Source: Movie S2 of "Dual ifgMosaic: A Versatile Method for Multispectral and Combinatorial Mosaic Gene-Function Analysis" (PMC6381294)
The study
The authors build DNA constructs, mouse ES cell lines and mice in which Cre recombination makes each cell express one of several mutually exclusive fluorescent proteins, optionally linked to a gene of interest, so that differently modified cells can be compared within one tissue.

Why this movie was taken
It tests the second-generation constructs in living cells. Mouse ES cells (G4 background) carry two alleles: iMb2-Mosaic (membrane-targeted YFP, Tomato or Tfp1) and iChr2-Mosaic (chromatin-targeted H2B-Cherry, H2B-EGFP or H2B-Cerulean). A cell may carry a membrane label, a nuclear label or both. The display colours are not keyed; outlines presumably show membrane proteins and filled nuclei H2B proteins. The cells grow on mouse embryonic fibroblasts. Confocal tile scans in 3D, 20x objective, 37°C, 5% CO2, every 15 min for 16 h according to the methods; no clock or scale bar is visible in the frames supplied. One merged view, no separate panels.

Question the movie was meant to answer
Can the membrane and nuclear labels of individual cells be distinguished and followed by live imaging, and how do the labelled cells behave over time?

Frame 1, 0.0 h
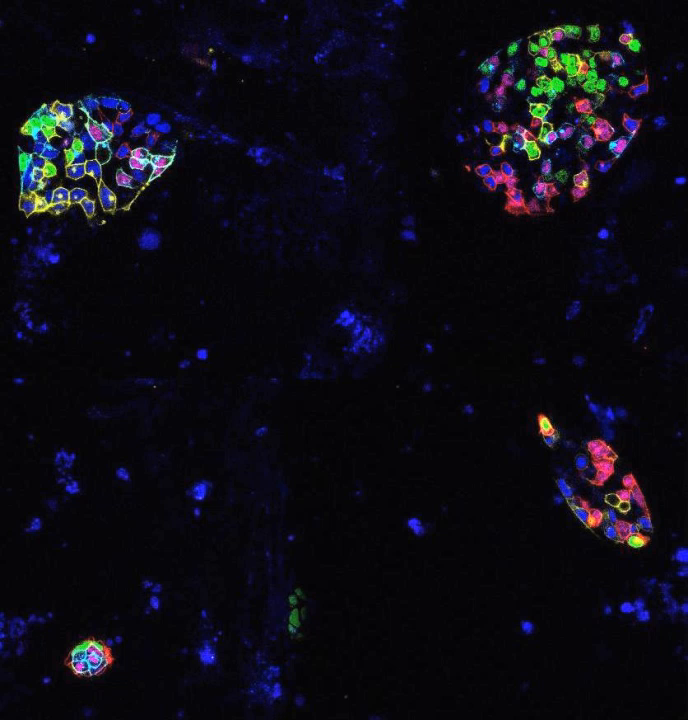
Mouse ES cells grow here as colonies on fibroblast feeders, normally held together by E-cadherin while they self-renew and divide about twice a day. In each cell, Cre can recombine either of two alleles. Because each recombination deletes the alternatives, the allele settles on one fluorescent protein, which daughters inherit. Membrane-tagged protein travels to the cell surface and outlines the cell, while H2B fusions join nucleosomes and mark chromatin. The experiment tests whether these paired labels stay readable as cells move and divide.

At the start, recombination has already diversified the colonies. In the enlarged colony, many cells pair an outline with a filled nucleus, others have only a nuclear label, and at least one outlined cell has a dark interior, as expected if the two alleles recombine independently. Bright spots inside some outlined cells are probably membrane protein in the Golgi or endosomes. Neighbours sharing a combination, such as the row along this colony's lower edge, may be sisters, but one frame cannot prove ancestry. The largest colony is finely mixed, so it probably contains many separately recombined cells. Smooth margins suggest cohesive colonies. The irregular signal between colonies is probably feeder or debris autofluorescence overlapping one H2B channel, rather than recombined ES cells.

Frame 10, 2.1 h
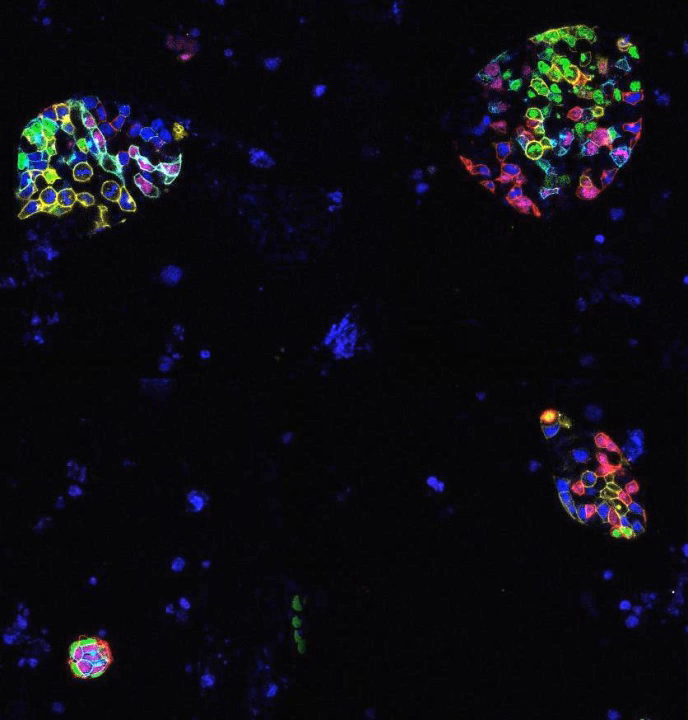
Colony cells are already dividing as they exchange positions, and both labels pass to the daughters. In the elongated colony, one cell rounds with its H2B signal condensed into a bar at 0.9 h and is replaced by two smaller cells with the same labels by 1.2 h. In the colony with the row of matching cells, another is round by 1.6 h with a two-lobed chromatin bar, and by 1.9 h two adjacent cells share its outline and H2B label. Several of the row's neighbours become circular by 2.1 h, at least one with a metaphase-like bar, so these cells enter mitosis nearly together, as related cells with similar cycle timing would. Their bright inner membrane spots disappear as they round. This fits the Golgi, which fragments as mammalian cells enter mitosis (PMC4679863).

The elongated colony becomes shorter and more compact as its cells rearrange, probably through actomyosin contraction balanced against cadherin adhesion. At its lower tip two adjacent nuclei share one label by 1.9 h, a weaker division candidate because a neighbour may have entered focus. The brightest cell at the opposite end rounds up, suggesting detachment, mitosis or early death.

In the small colony, flattened nuclei with one H2B label lie around a core with another label by 0.9 h.

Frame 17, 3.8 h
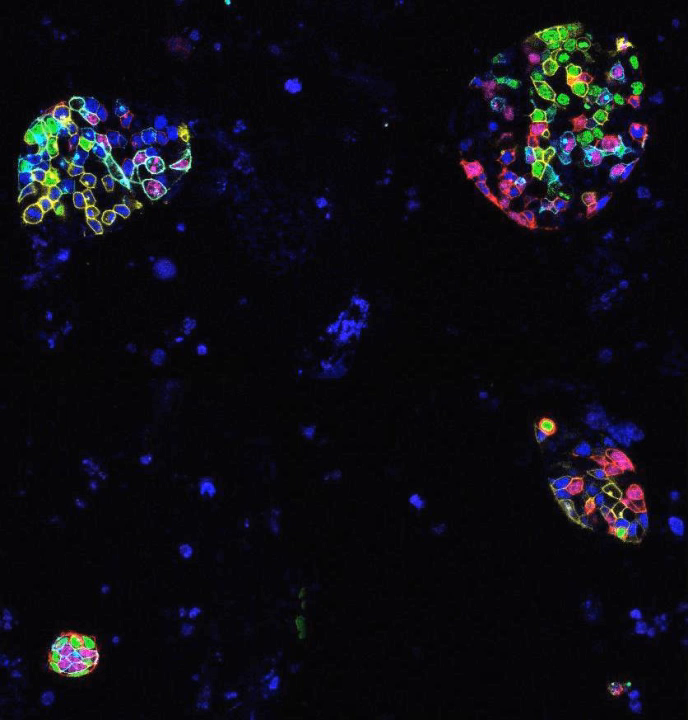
The matching cells along the first colony's lower edge pass through division as a group. The round cells of 2.1 h give way by 2.4 h to smaller cells, several in pairs, with the same membrane and nuclear labels. Another cell of the group, round with a chromatin plate at 2.6 h, is replaced by two by 2.8 h. On the colony's outer side, a round cell at 3.8 h holds two separated H2B masses within one outline. This is anaphase, so chromosome separation is resolved directly, and inheritance of both labels is what stable recombination predicts.

In the largest colony, two cells at the lower margin show sharp metaphase plates at 3.1 h, and by 3.3 h matching pairs occupy their places. Edge cells sharing one membrane label stretch into a nearly continuous rim as this margin advances, probably spreading on their substrate while cadherin junctions hold them to the colony. The small colony shifts as a unit with its nuclear labels still grouped, so it is cohesive and probably weakly anchored.

The bright cell on the elongated colony shows a distinct core inside its outline from 2.6 h, so its nucleus was probably obscured rather than lost. Staying round this long favours detachment, arrest or stress over ordinary mitosis. Only one of the tip's paired nuclei remains clear, leaving that division unconfirmed.

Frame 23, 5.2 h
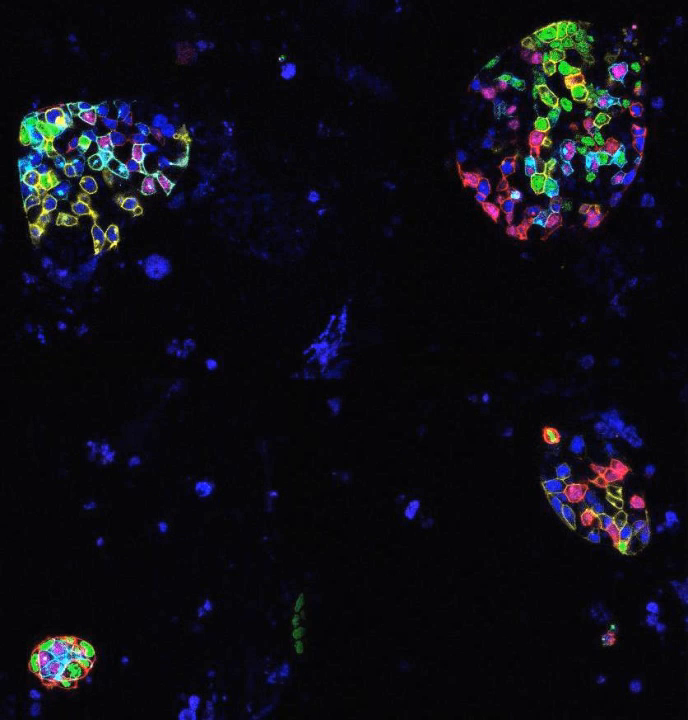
Division can now be followed from chromatin to daughters on the first colony's outer, feeder-facing edge. The cell in anaphase at 3.8 h gives two small rounded profiles by 4.0 h. Its larger neighbour, still round with condensed H2B signal at 4.0 h, is replaced by 4.2 h by two adjacent cells that share its membrane outline and H2B label. Both turn angular and lengthen side by side by 4.9 h, as daughters do when mitotic cortical tension relaxes and they re-adhere. Other cells inside the colony round with condensed chromatin at 4.5–4.7 h.

The related-looking cells along the lower edge spread apart and the margin draws into straighter sides with pointed ends, probably because tension builds between adhesion points. Two of them, with matching labels, move outward together by 4.5 h. They were already separate neighbours at 3.8 h, so their pairing shows a shared clonal label rather than a division seen here. Dark gaps between cells may hold unlabelled or out-of-plane cells.

The small colony's section grows by nearly half, too fast for growth alone, so it is perhaps flattening onto its substrate. Its rim and core keep different membrane labels. The bright round cell turns irregular and its core uneven, keeping death or delayed mitosis possible.

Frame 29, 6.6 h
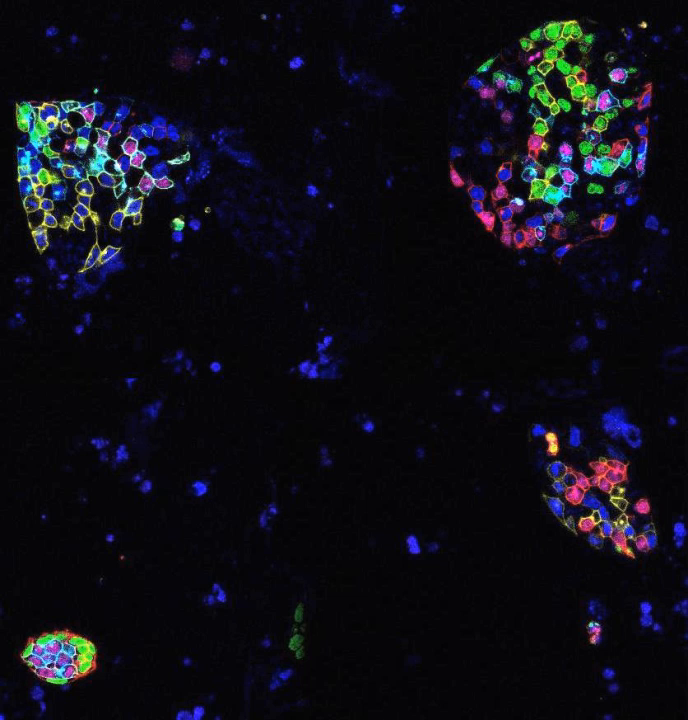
Two matching cells from the first colony's lower edge pull away from their neighbours. Still oval at 5.2 h, they become angular by 5.6 h, then lengthen into pointed, parallel shapes, with a thin membrane strand trailing back to the colony. The strand is probably a retraction fibre or a stretched adhesion, and actin-driven protrusion against cadherin attachment would produce this shape. They stay in contact with each other, but sisterhood was not seen.

Divisions continue behind them. In the same colony's lower group, a round cell with barred chromatin at 5.6 h is replaced by two by 5.9 h, and its neighbour repeats this between 5.9 and 6.1 h. In the largest colony, a round cell's H2B signal forms a plate at 5.6 h and two unequal masses by 5.9 h, probably early anaphase, although only one daughter nucleus is clear at 6.1 h. Near the top of that colony, another nucleus becomes narrow, bright and two-lobed by 6.6 h, consistent with metaphase or anaphase.

The long-rounded bright cell becomes two-lobed from about 5.9 h, its nuclear and membrane signals now merged. Apoptotic blebbing fits best, but late cytokinesis remains possible. The labelled sphere that appears abruptly beside the first colony is probably a drifting dead cell.

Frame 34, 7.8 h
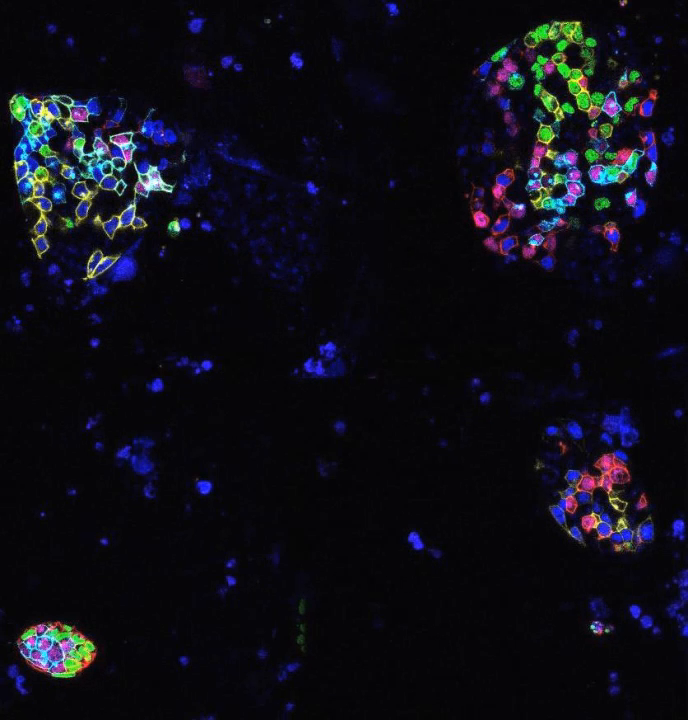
The largest colony's lower rim breaks its continuity as edge cells retract and reshape. The long cell bridging the lower margin at 6.6 h shortens by 6.8 h, and its neighbours become separate, angular cells still keeping their labels. Actomyosin contraction probably overcame thin adhesions there. The two-lobed nucleus near the top gives no traceable daughter pair, so that division stays unconfirmed. Elsewhere in this colony, two separated H2B masses lie inside one round outline at 7.5 h, consistent with anaphase.

In the first colony's upper part, a large round cell at 6.8 h is replaced by two smaller ones with the same labels by 7.1 h, pressed together and filled out by 7.5 h, a probable division. The detached pair keeps a thinning strand to the colony until about 7.3–7.5 h and loses it by 7.8 h. It then draws into a shorter, tightly apposed pair, so these cells now hold more to each other than to the group. Near the feeder-facing daughters of 4.2 h, a small outlying cell meets the colony around 7.1–7.3 h, and the contact zone becomes bright and spiky, suggesting overlapping protrusions.

The long-rounded bright cell shrinks to a faint fragment by 7.3 h. This favours death and fragmentation over cytokinesis, though drift out of focus could contribute.

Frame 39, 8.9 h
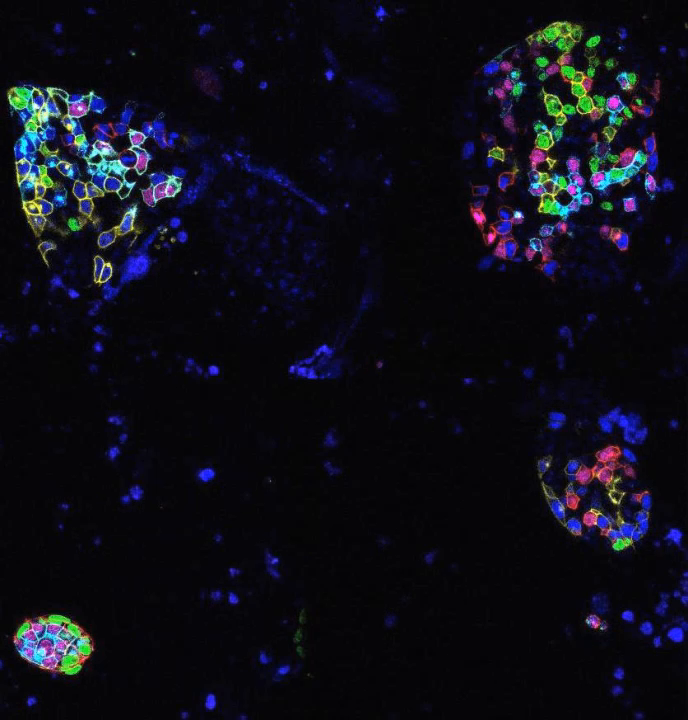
Several cells divide while the first colony consolidates its contacts. Just inward from its outer edge, a round cell holds two parallel H2B masses at 8.2 h, which is anaphase. By 8.5 h a small round cell with the same labels occupies its place, and the second daughter cannot be separated from a like-labelled neighbour. Beside them, a different cell is round at 8.9 h with its H2B signal in a narrow bar, a metaphase plate. In the largest colony, two round outlined cells hold plates at 8.2 h and give smaller round cells by 8.5 h. The elongated colony has a plate at 8.0 h, with only smaller profiles there by 8.2 h.

Where the outlying cell joined, spiky membrane gives way by 8.7 h to smooth polygons with separate nuclei, as expected if protrusions were replaced by cadherin junctions under cortical tension. The detached pair loses its points and becomes compact and smooth-sided, so protrusion has probably subsided. The labelled sphere drifts, looks uneven by 8.5 h and then vanishes, consistent with a loose dead cell.

In the small colony, flattened nuclei with one H2B label still line the rim around a differently labelled core, as they have since early in the movie, while the colony as a whole has become oval. This could reflect sorting or clonal growth in place.

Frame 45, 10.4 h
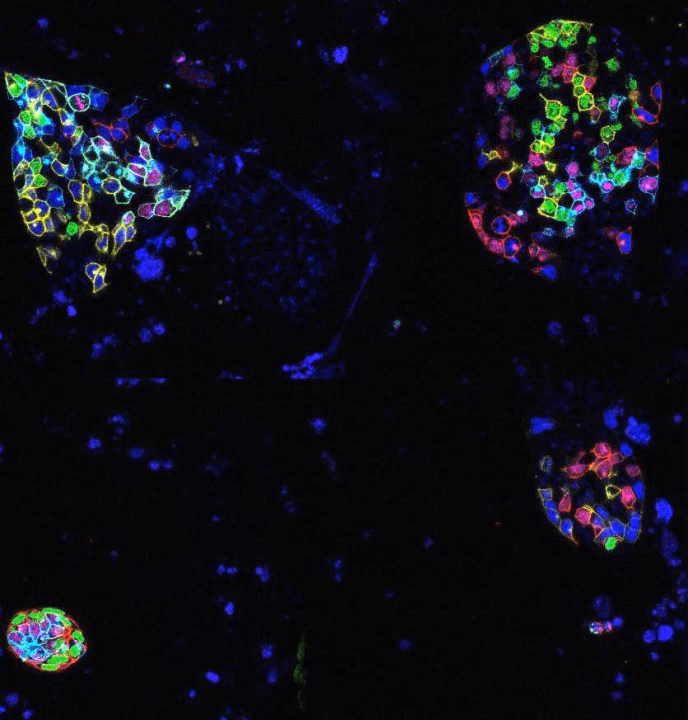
Mitoses now pass from condensed chromatin to daughters within two or three frames. In the largest colony, a membrane-outlined cell rounds with condensed H2B signal at 9.9 h, holds two masses at opposite poles by 10.1 h, and is two cells with the same outline and nuclear label by 10.4 h. In the first colony, a cell rounds at 9.9 h with chromatin at opposite ends and a dark centre, as in late anaphase, and adjoining cells with its outline lie there by 10.1–10.4 h, although similar outlines lay there earlier. On that colony's upper edge, a cell that is angular with a filled nucleus through 10.1 h is circular by 10.4 h with its chromatin in a bar across the middle. This fits a metaphase plate seen edge-on, the membrane label confirming mitotic rounding in the same cell. The bar-shaped nucleus of 8.9 h cannot be traced to daughters.

The detached pair resumes shape change, becoming angular and then stacked and pointed outward, still in contact. A nearby feeder-like cell loses its long process by 10.4 h, through retraction or a focus shift.

In the largest colony, lower-left edge cells re-form a smooth rim, so the earlier break was reversible, probably through renewed spreading and adhesion.

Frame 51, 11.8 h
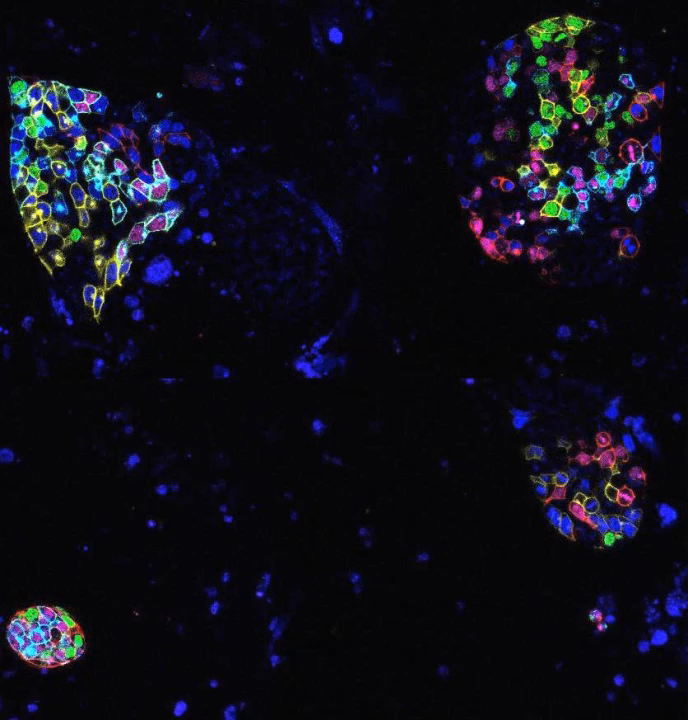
One division in the largest colony can be read stage by stage. A cell's chromatin is condensed but scattered at 10.8 h, aligned in a plate at 11.1 h, split into two parallel masses with membrane between them at 11.3 h, and housed in two matching cells by 11.5 h. The round cell on the first colony's upper edge, barred at 10.4 h, likewise holds two nuclei with a membrane partition by 10.6 h, and its daughters are angular by 11.1 h. Spindle-driven segregation and ingression of an actomyosin ring would explain the fast step, and re-adhesion the slower flattening. Daughters keep the parental labels, as expected from inherited recombined alleles.

Deeper in the first colony, a round cell with compact chromatin at 11.1 h gives way by 11.3 h to two rounded cells with matching labels. A large cell in the largest colony, its chromatin scattered at 11.5 h, has a long plate at 11.8 h, and the elongated colony has up to three cells with bar-like chromatin at 11.8 h, so cycling is asynchronous across colonies.

One H2B-labelled nucleus in the largest colony shrinks by about 11.3 h to a small bright body that stays in place, probably apoptotic condensation. The detached pair in the first colony lengthens side by side as a colony cell extends toward it, perhaps renewing contact.

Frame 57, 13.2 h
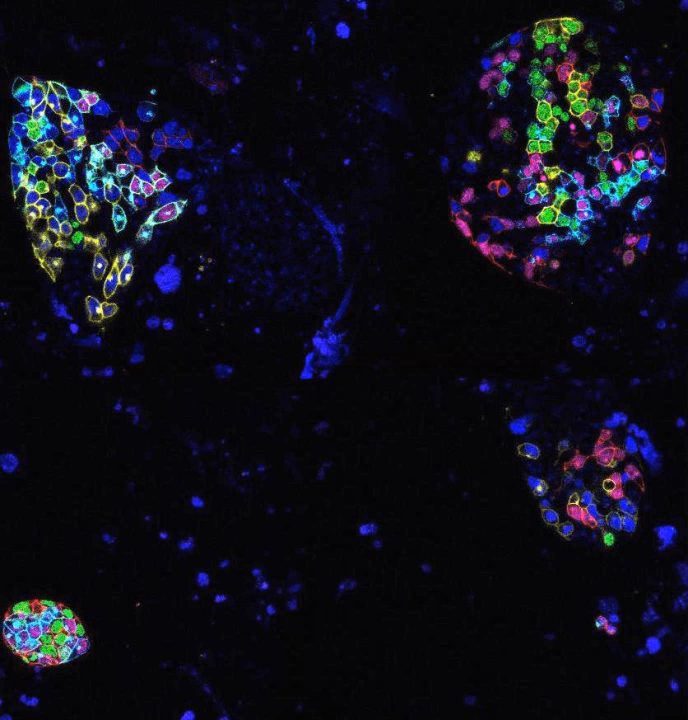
Neighbouring mitoses run at visibly different speeds. On the first colony's feeder-facing side, a large round cell has a plate at 12.2 h, two separated masses at 12.5 h and two daughters with matching labels by 12.7 h, angular by 13.2 h as they re-adhere. The elongated colony's barred cell of 11.8 h is also two matching cells by 12.0 h. In the largest colony, by contrast, the plate seen at 11.8 h persists to 12.7 h, turning within the cell over the first half hour, before two compact masses lie in separate round outlines by 12.9 h. Its chromosomes look aligned throughout, so anaphase rather than gross alignment was delayed. An unattached chromosome too small to resolve, holding the spindle checkpoint, or imaging stress could explain this. A cell just beside it, with a different H2B label, holds separated masses at 12.0 h, so the delay is not shared by the whole region.

Below the first dividing cell, a stretched cell's labelled neighbour fades, its H2B signal giving way mainly to membrane signal. It is probably leaving the focal plane, since losing or switching labels is unlikely.

The detached pair retracts its points and becomes compact, still paired. The largest colony's lower-left rim remains spread.

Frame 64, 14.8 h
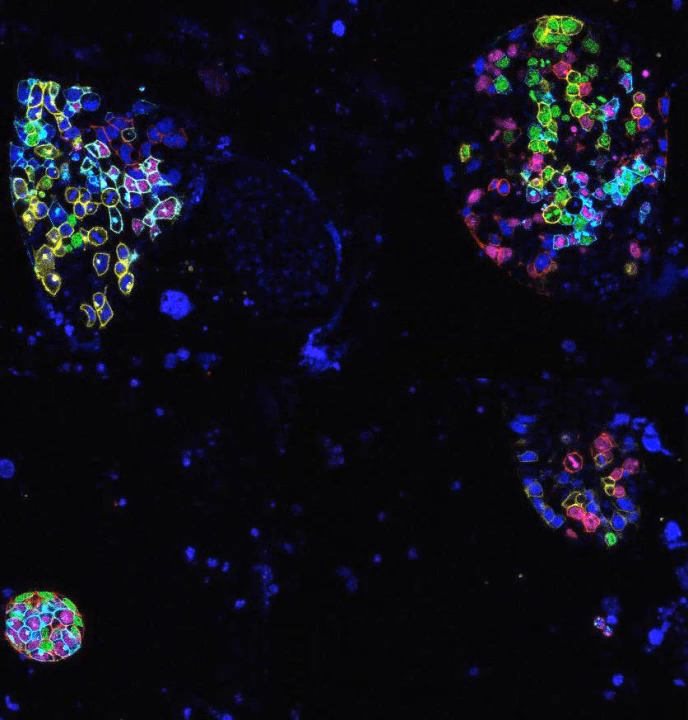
Two sister cells in the largest colony die soon after birth. The daughters of the long metaphase swell back to filled nuclei by 13.4–14.1 h, then one collapses into an irregular mass at 14.4 h, and by 14.6–14.8 h both have broken into small labelled fragments. Joint loss of nucleus and membrane fits apoptosis. Elsewhere, delayed metaphase can induce apoptosis (PMC4882748), so the slow mitosis is a plausible cause, but light damage is too. A compact body with their H2B label appears within an adjoining cell's outline and may have been engulfed, as mouse blastocyst cells do to dying neighbours (PMC8085119).

Other divisions succeed. Nearby, an outlined cell with a plate at 14.4 h becomes two round cells joined by a bright membrane spot at 14.6 h, probably late cytokinesis. On the first colony's feeder-facing edge, a round cell with condensed H2B signal at 14.1 h is two cells by 14.4 h, angular by 14.8 h. In its lower group, a cell with a plate at 13.6 h gives three stacked cells by 14.1 h including its neighbour. One of the detached pair also rounds by 13.6 h, and three matching cells lie there by 13.9–14.1 h, so it probably divided.

The elongated colony contains a clear chromatin bar by 14.6 h. The small colony becomes rounder, with its rim-type label now also inside the core, perhaps through rotation or a shifted section.

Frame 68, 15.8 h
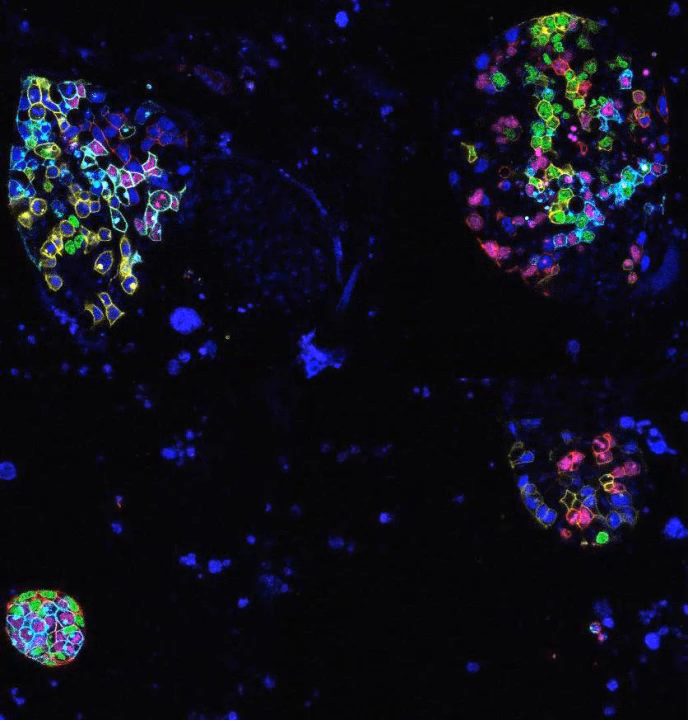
The elongated colony now provides a well-resolved division: the barred chromatin of 14.8 h splits into two parallel masses within a still-round cell by 15.1 h. This is anaphase, when cohesin cleavage lets the spindle pull sister chromatids apart. Two adjacent cells with the same paired labels occupy the site by 15.3 h and fill out by 15.8 h, probably as chromatin decondenses. At 15.8 h another cell at this colony's upper end is round with a new chromatin bar.

In the first colony, the metaphase-like cells are replaced by smaller matching cells by 15.1 h, supporting division. On the feeder-facing edge, the large stretched cell rounds between 15.1 and 15.8 h, and its evenly filled nucleus becomes bright clumps, consistent with prometaphase. Its neighbour stays attached, so cadherin contacts probably persist through rounding. A left-edge cell also rounds with a chromatin bar at 15.3 h, but its outcome is unclear.

The detached group still holds three matching cells, supporting division of one of the original pair, and its crescent-shaped cell regains an angular, nucleated profile, probably by respreading. In the largest colony, the fragments of the dead sisters continue to fade.

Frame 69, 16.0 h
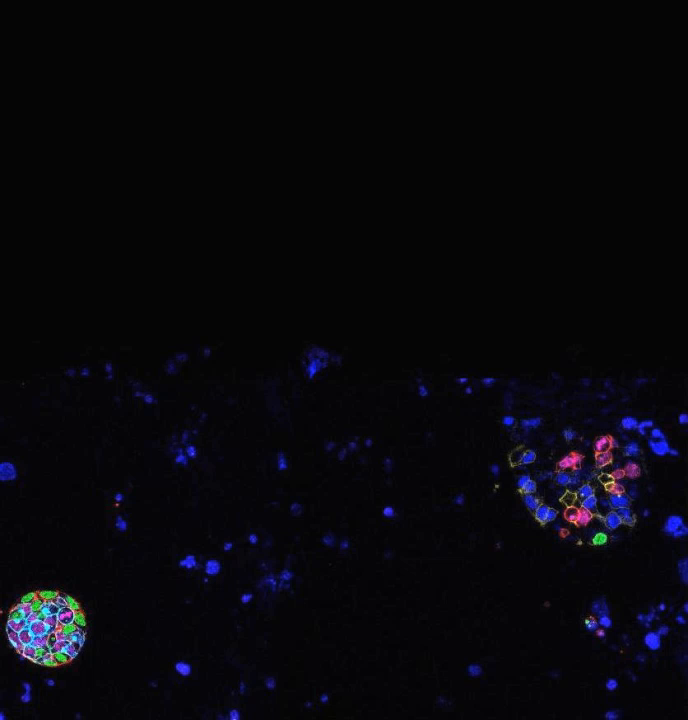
The two upper colonies cannot be followed here: their imaging tiles are blank, with a sharp cut-off that even truncates the feeder signal, so this is a missing acquisition and not cell death or loss of expression. The fate of the first colony's large prometaphase-like cell therefore stays unknown.

The two colonies still imaged remain cohesive and keep their mosaic of labels. The small colony becomes more nearly circular, and one H2B label again lies mainly toward its rim around differently labelled core cells. Cortical tension balanced by cadherin adhesion would favour this compact form, although a shifted section could contribute. Near its edge, one round, outlined cell now appears to hold its H2B signal as a compact bar, a possible metaphase plate that a single frame cannot confirm.

Most of the elongated colony changes little, and the H2B-only nucleus at its lower tip persists. At its upper end, the round cell with barred chromatin at 15.8 h is still barred, consistent with metaphase and with no chromosome separation yet. A round outlined cell near the lower tip is clearer, through rounding or a focus change.

